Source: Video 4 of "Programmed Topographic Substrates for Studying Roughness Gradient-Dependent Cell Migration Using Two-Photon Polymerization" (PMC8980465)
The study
The authors make polypropylene films with programmed surface roughness (Rz, peak-to-valley height) by two-photon polymerization and nanoimprinting, coat them with fibronectin, and film single MG63 human osteosarcoma cells on them.

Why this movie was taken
It shows a cell on the graded substrate called G20, where roughness changes in steps ("stairs") 20 µm wide along the x-axis; Rz ranges over about 0.3 to 1.0 µm. The companion movie uses 40 µm steps. Single panel, transmitted light (phase contrast), no fluorescent marker. The regularly spaced vertical lines appear to be the stair boundaries, so their spacing should be about 20 µm. Contrast is low because the rough surface scatters light. Which side is rougher is not marked. Images were taken every 10 min in the study, but no clock or scale bar is visible, and the time covered is unsure. Black bands above and below are empty.

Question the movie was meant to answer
How do the cell's shape, position and orientation behave over time on a stepped roughness gradient?

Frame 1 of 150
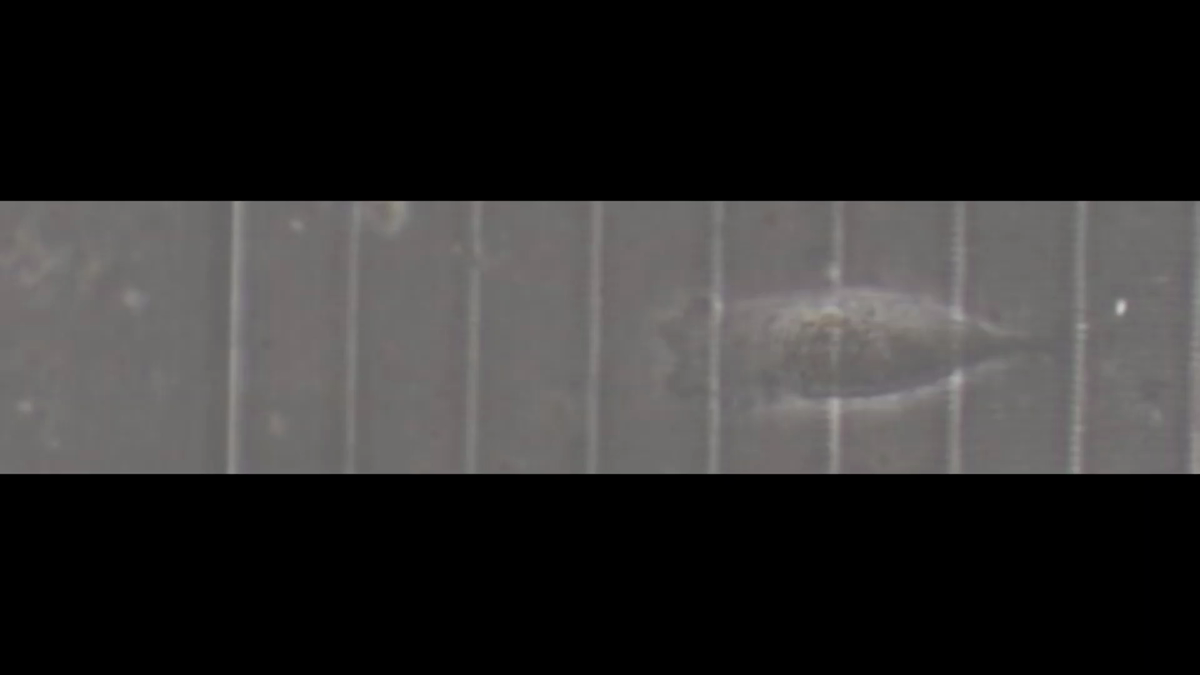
A single MG63 osteosarcoma cell is sitting on a fibronectin-coated film and appears already polarised along the roughness gradient. Its long axis runs across the stair boundaries. It tapers to a thin tail at one end, while the other end is broad, thin and ragged, like a lamellipodium facing the unlined margin of the film. Taking the boundaries as 20 µm apart, the cell is roughly 60–65 µm long and 20 µm wide, so it crosses three boundaries and touches about four stairs at once. The thick, granular middle probably holds the nucleus and surrounding organelles.

Cells like this grip fibronectin mainly through integrins. In other adherent cells, actin polymerisation pushes the front forward, new adhesions anchor it, and myosin II contraction pulls the body along and detaches the rear. Roughness can alter where adhesions form and how long they last, so a cell spanning several stairs may have different grip at its two ends. The experiment asks whether that difference steers, reorients or holds the cell.

One frame cannot show movement: the shape suggests migration toward the unlined margin, but the tail could also be a stable protrusion. Adhesions and actin are unlabelled, and which side is rougher is unknown.

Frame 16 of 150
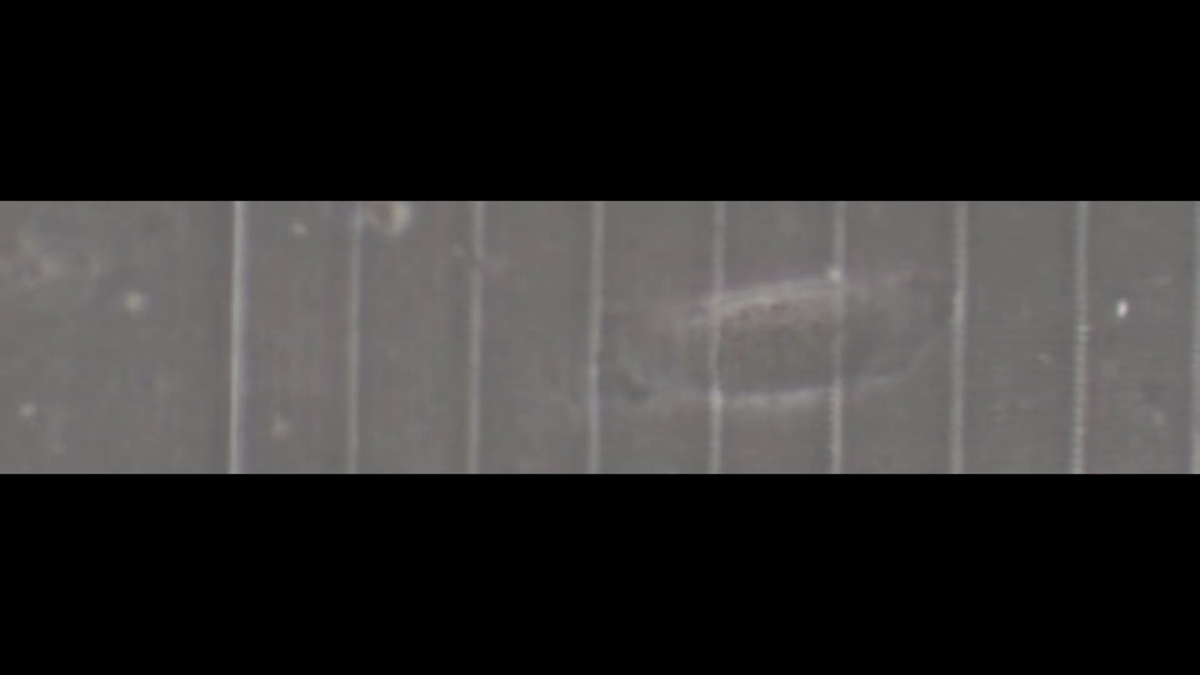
The cell has moved toward the unlined margin, which supports the earlier reading of its broad end as the leading edge. The front has advanced about 10 µm and now lies at the next stair boundary, and the thick body has followed by roughly 13 µm. The pointed tail is gone and the rear end has come in by about 18 µm, so its adhesions have probably released under myosin II-driven contraction. Because the rear moved further than the front, the cell has shortened from about 66 to 58 µm.

The trailing end has not stayed narrow. It is now broad, thin and ragged, ending near a boundary, which suggests that protrusion resumed there after the tail let go. With thin lamellae at both ends, the cell looks less clearly polarised and could slow or reverse. Its weaker edge halo suggests it has also flattened, though a focus change could contribute.

The long axis still runs across the stairs, now tilted by about 10°. Both ends lying near boundaries could mean that steps impede protrusion, but one position may be coincidence. Speed cannot be stated without reliable timing.

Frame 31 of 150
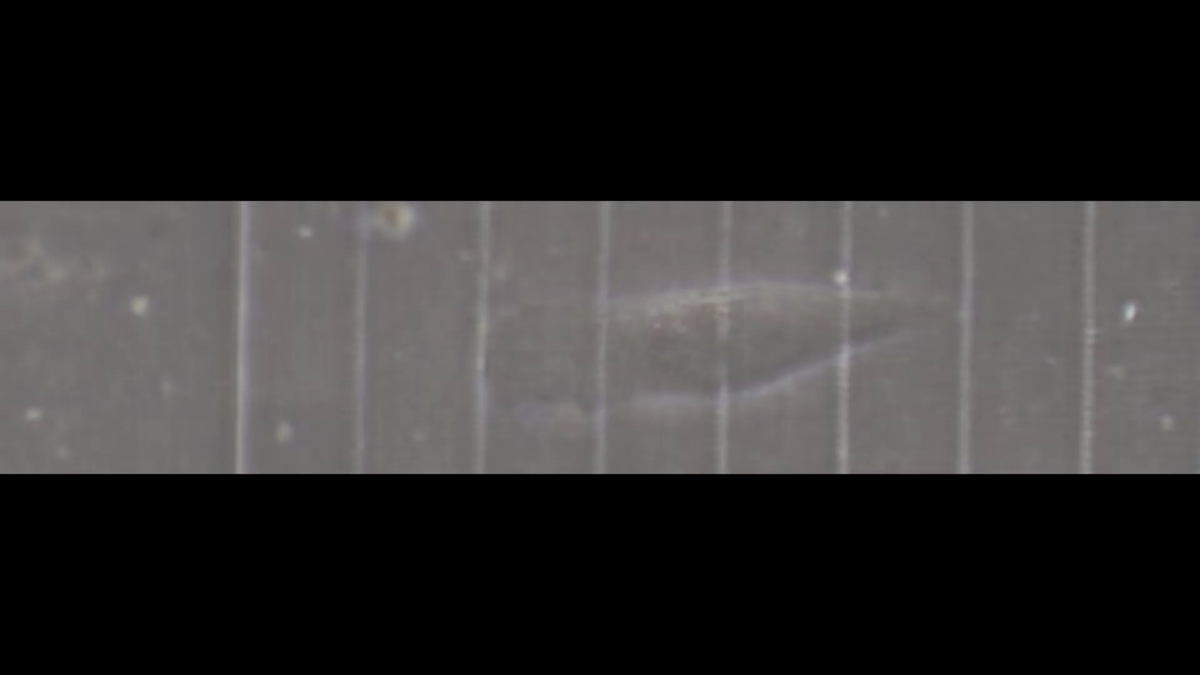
The cell has repolarised and resumed migrating toward the unlined margin, so the slowing or reversal I suggested did not happen. Its front has crossed the nearby boundary and spread a faint, broad lamella over most of the next stair, an advance of nearly 20 µm. A thicker patch at one front corner may be a membrane ruffle. The thick body has followed by about 13 µm, while the rear tip still lies near the same boundary, so the cell has stretched to nearly 80 µm.

The broad rear has narrowed into a pointed tail. Its straighter, concave side suggests tension between adhesions, probably from actomyosin contraction pulling against a rear that has not yet released. The movie shows only the states before and after this change, so how quickly the rear narrowed, and whether that came before or after the front spread, is unknown.

The cell remains aligned across the stairs. A boundary therefore does not block it, although the front again ends near one, so boundaries could still be places where protrusion pauses.

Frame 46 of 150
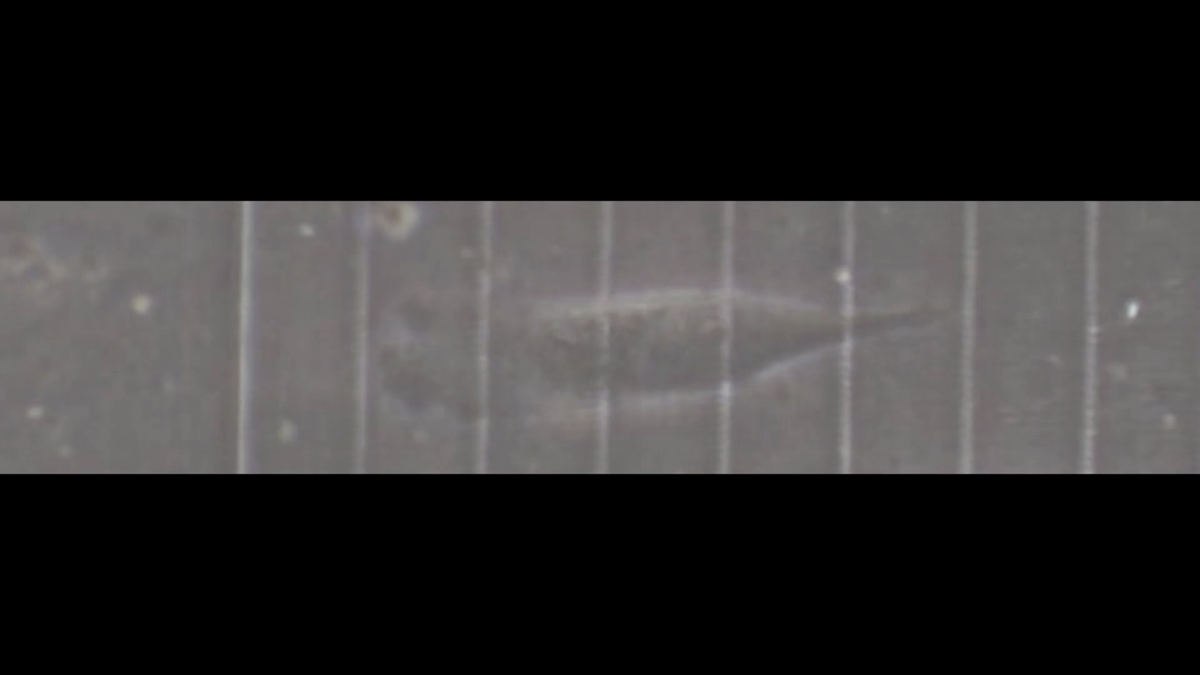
The cell keeps migrating toward the unlined margin, but its front is outrunning its rear. The faint lamella has crossed another boundary and advanced nearly 20 µm, almost the full width of the next stair. Two darker patches near its edge are probably thicker lobes or ruffles, while the earlier corner patch has gone, as expected of a transient ruffle.

The thick body has followed by about 12 µm, but the rear tip has moved only a few micrometres, stretching the cell to about 95 µm. The tail has thinned from about 12 to 3–4 µm wide where it crosses a boundary, suggesting that actomyosin contraction has drawn cytoplasm forward while adhesions at the tip still hold. Rear release, rather than protrusion, now seems to limit net movement.

The cell remains aligned across the stairs. Its front again lies near a boundary, but with such sparse sampling this does not establish a pause there.

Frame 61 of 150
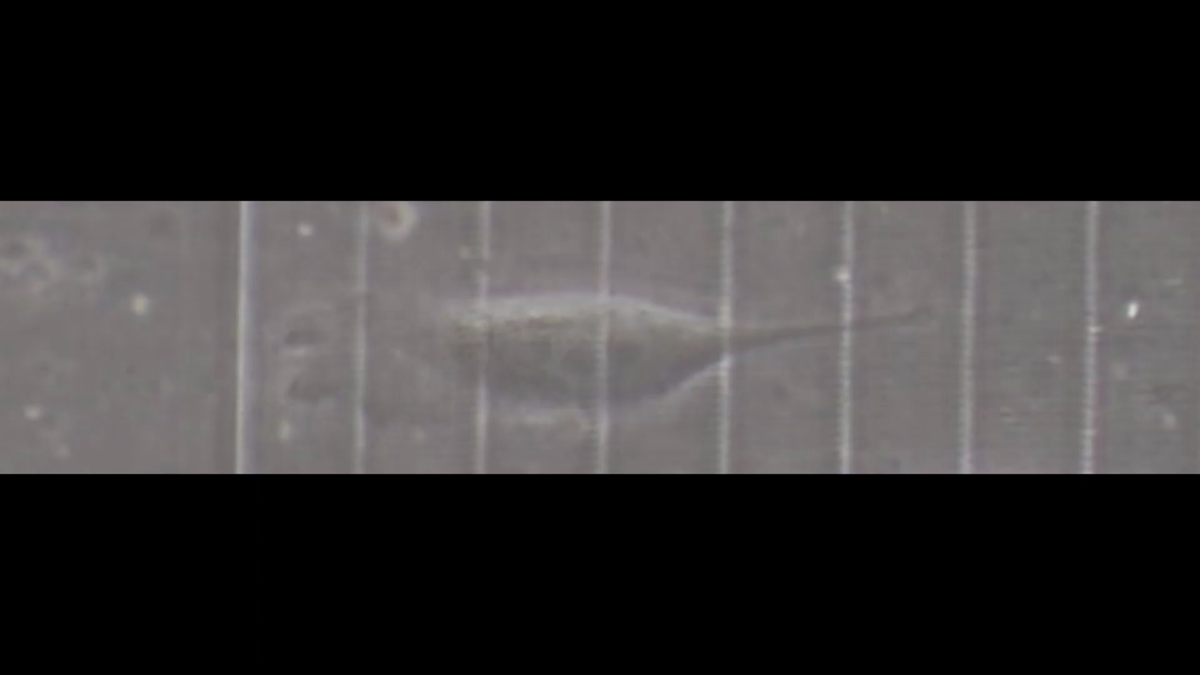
The cell keeps crawling toward the unlined margin while its tail stays anchored. The front has crossed another boundary, advancing about 16 µm. Its two thicker lobes have moved forward with it, which supports their being part of the protruding edge. The thick body has followed by about 14 µm and its rear has narrowed by a full stair, but the tail tip has shifted only 2–3 µm.

The cell now spans about 105–110 µm, including a straight tail some 33 µm long and 2 µm wide. Such a taut, thin process suggests that contraction has moved most cytoplasm forward while a small adhesion site at the tip still holds. The body also looks more compact, with a stronger edge halo, so it has probably thickened. The anchored rear is therefore not stopping the body.

The cell remains aligned across the stairs. Its front ends about 7 µm short of the last boundary, which weakens my suggestion that protrusion pauses at boundaries.

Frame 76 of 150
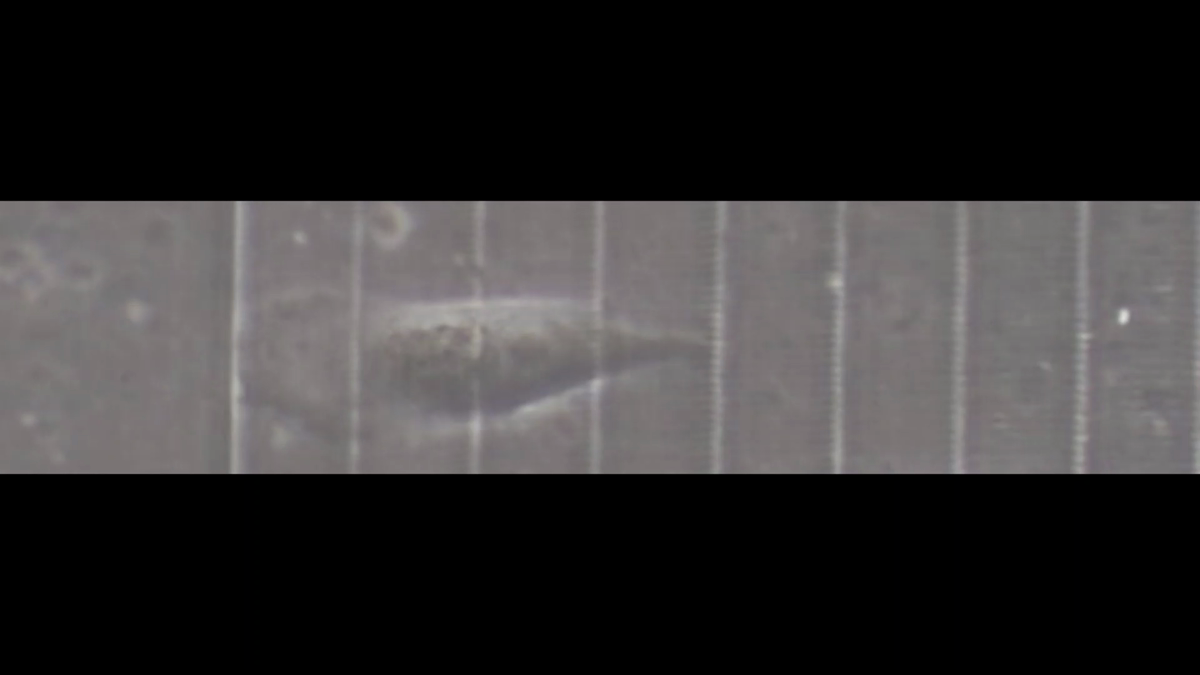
The cell has finally released its anchored rear, completing the cycle of protrusion, body movement and tail retraction. The tail tip has come forward about 34 µm, giving up nearly two stairs, while the thick body advanced about 13 µm and the front only about 7 µm. The cell has therefore shortened to roughly 80 µm, with a blunter tail ending at a boundary. Actomyosin tension probably overcame the last rear adhesions and the taut process recoiled, but whether it snapped back or slid gradually is not resolved. No remnant is visible on the vacated stairs, although fine retraction fibres could be lost at this contrast.

The two front lobes have gone, as transient ruffles would. A faint lamella now fills most of the last stair, with a darker, oblique edge on one flank reaching the final boundary. The front has not visibly crossed onto the unlined margin; whether that border stops it is the next test. The cell remains aligned across the stairs.

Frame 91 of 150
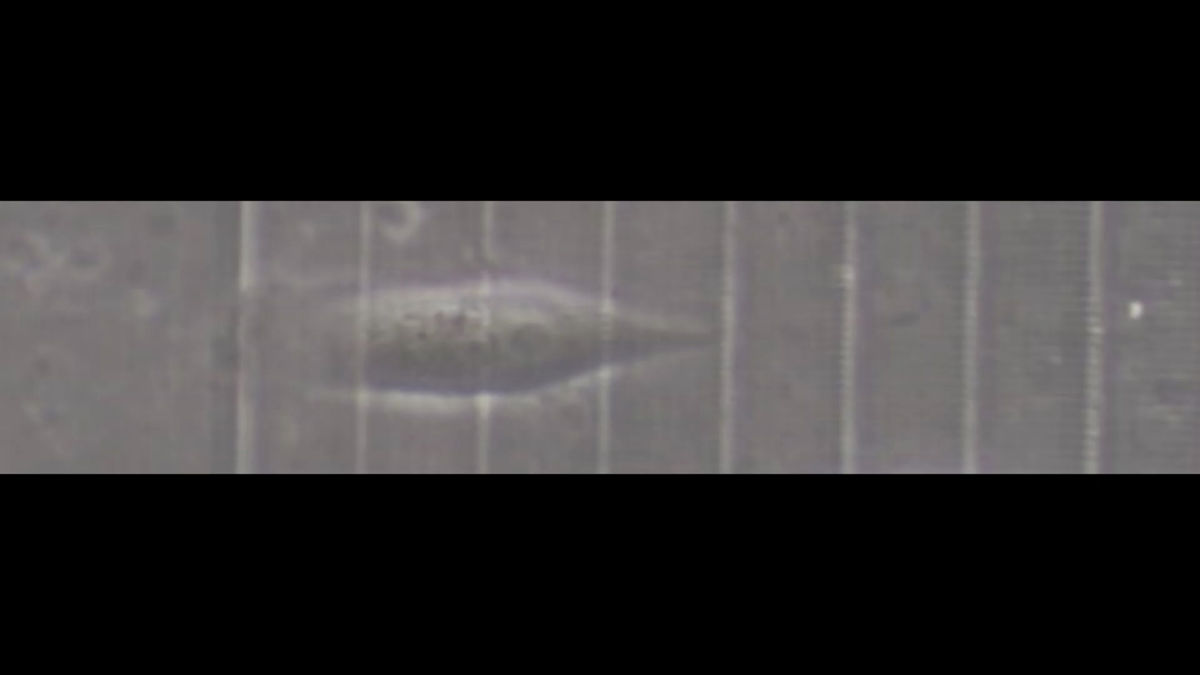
The cell has slowed at the end of the stepped zone. Measured against the boundaries, which have drifted slightly with the field, the tail tip and the granular region near the cell's centre have each advanced only about 2 µm. The front of the thick body has filled forward by about 7 µm, crossing the boundary it had nearly reached, so cytoplasm is moving into the lamella faster than the cell as a whole is moving.

The dark oblique edge on the front flank has gone, and that side of the body is now nearly straight with a stronger halo. The cell has probably withdrawn this protrusion and thickened into a more symmetrical spindle under actomyosin tension.

A faint lamella still reaches the last boundary, and a small dark patch just beyond it may be a ruffle testing the unlined margin, though contrast is too low to be sure. Slowing could reflect the border, renewed rear anchorage or an ordinary pause. Alignment across the stairs persists.

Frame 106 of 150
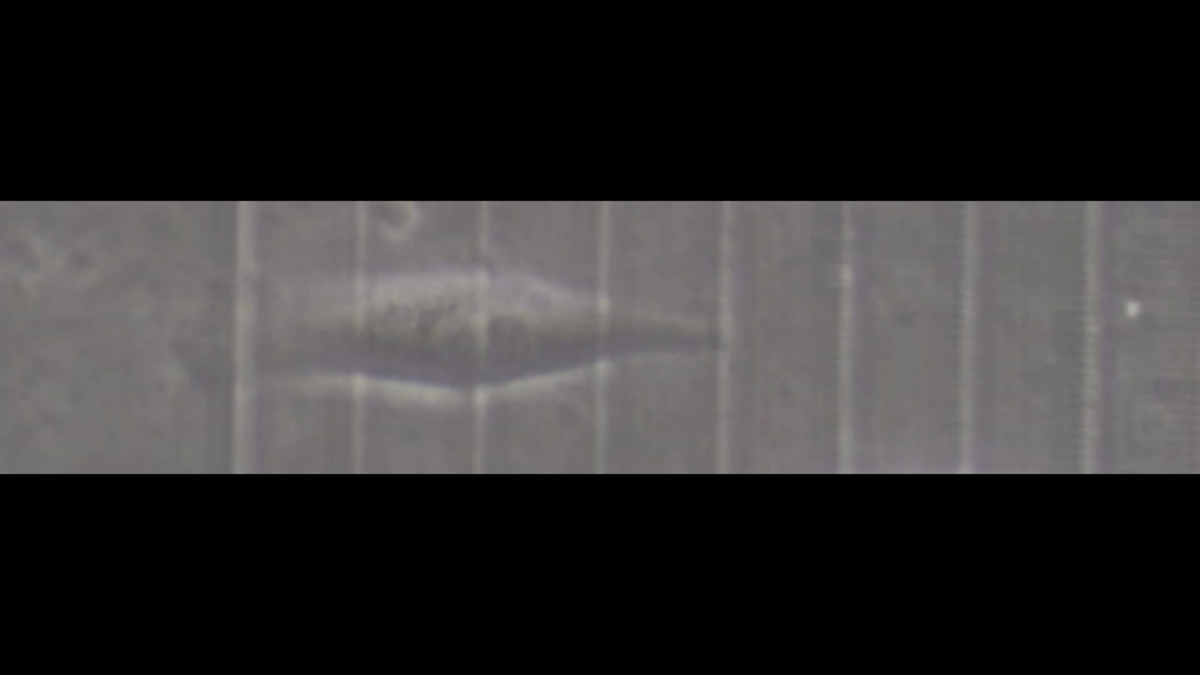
The cell is extending again while its body stays almost in place, and its front has probably crossed onto the unlined margin. The small dark patch beyond the last boundary has grown and now reaches about 10 µm past it, up from about 4 µm. This supports its being a protruding ruffle or lamella, and argues against the border being an absolute stop. The distinct flank edge has also advanced about 7–8 µm across the last stair, and the front of the body now tapers into the lamella.

Relative to the boundaries, the granular centre has moved forward only about 2 µm. The tail has not followed: its tip has become blunter and sits on the boundary behind it, about 2 µm further back. Rear adhesion has probably been renewed there, beginning another stretch-before-release phase, with overall length now near 90 µm. The weaker upper halo could mean flattening, but focus has softened too. Alignment across the stairs persists.

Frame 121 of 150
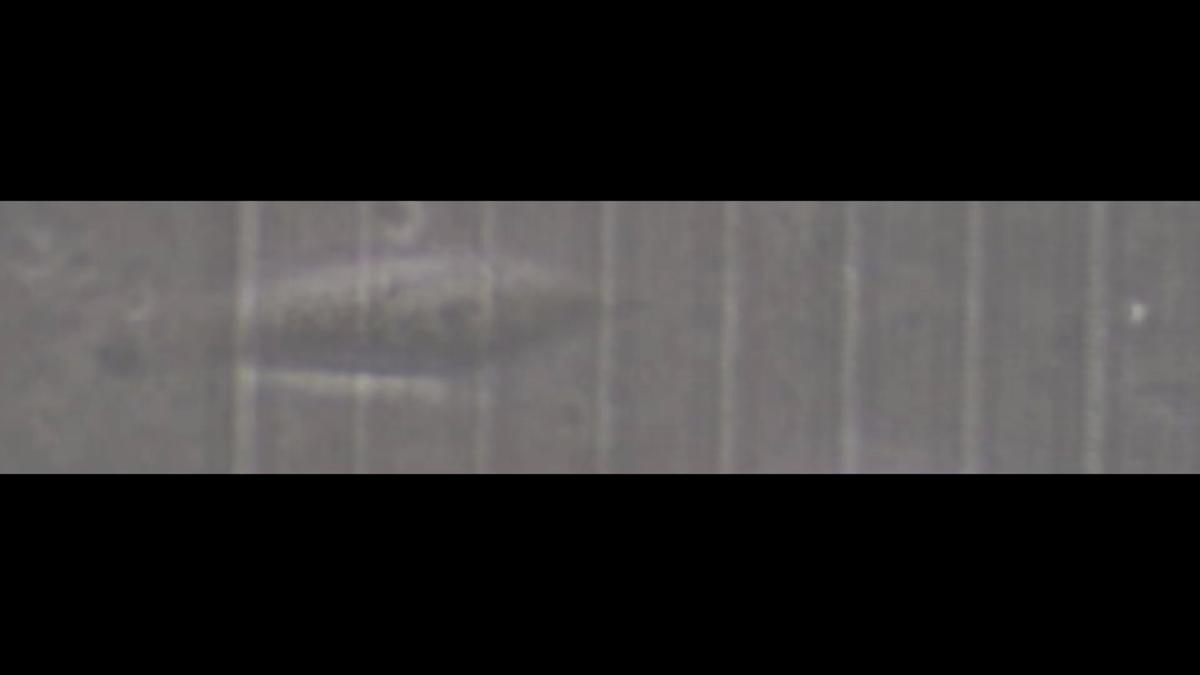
The cell has released its tail and moved forward again, so the renewed rear anchorage I inferred was short-lived. The tail tip withdrew by about one stair (20 µm), to near the next boundary, although the movie does not show how fast it let go. A faint streak behind it may be a retraction fibre. The granular body advanced roughly 10 µm, and its front now reaches the last boundary, bringing much more of the cell's thickness to the border. Overall length has dropped only slightly, to about 85 µm, because the front moved too.

The dark ruffle-like patch now lies about 25 µm onto the unlined margin, some 14 µm further than before. If it is still joined to the body by a very thin lamella, which contrast barely reveals, the border does not stop protrusion, and the earlier slowing was probably a pause. Myosin II contraction pulling against new front adhesions probably freed the rear. The axis tilts slightly more but still runs across the stairs.

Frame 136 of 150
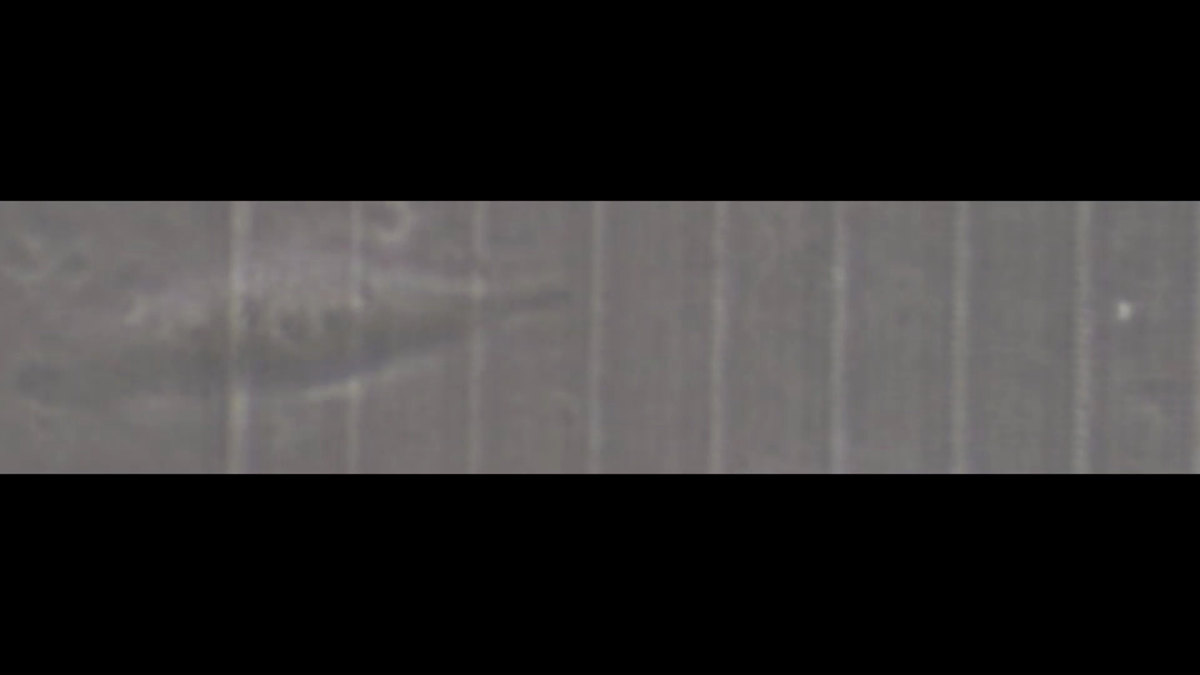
The cell is now carrying its body, not just its leading edge, off the stepped zone. Its granular middle has advanced roughly 15 µm, and cell thickness now straddles the last boundary. The ruffle-like patch, now about 37 µm onto the unlined margin, is visibly joined to the body by a broad, tapering lamella. This strengthens the earlier reading that it belongs to the cell and that the border does not block migration.

The tail tip has come forward only about 4 µm and its last 15 µm has thinned into a dark, narrow process, so the cell has stretched to about 92 µm. Adhesions at the tip are probably resisting myosin II-driven contraction again, though less tail is held than in the earlier long stretch. The straight flank has become curved and its halo weaker, probably because the cell has flattened as it spread, although focus may contribute.

The axis tilts a few degrees more but still runs mainly across the stairs. Whether losing the steps loosens this alignment is only a guess.

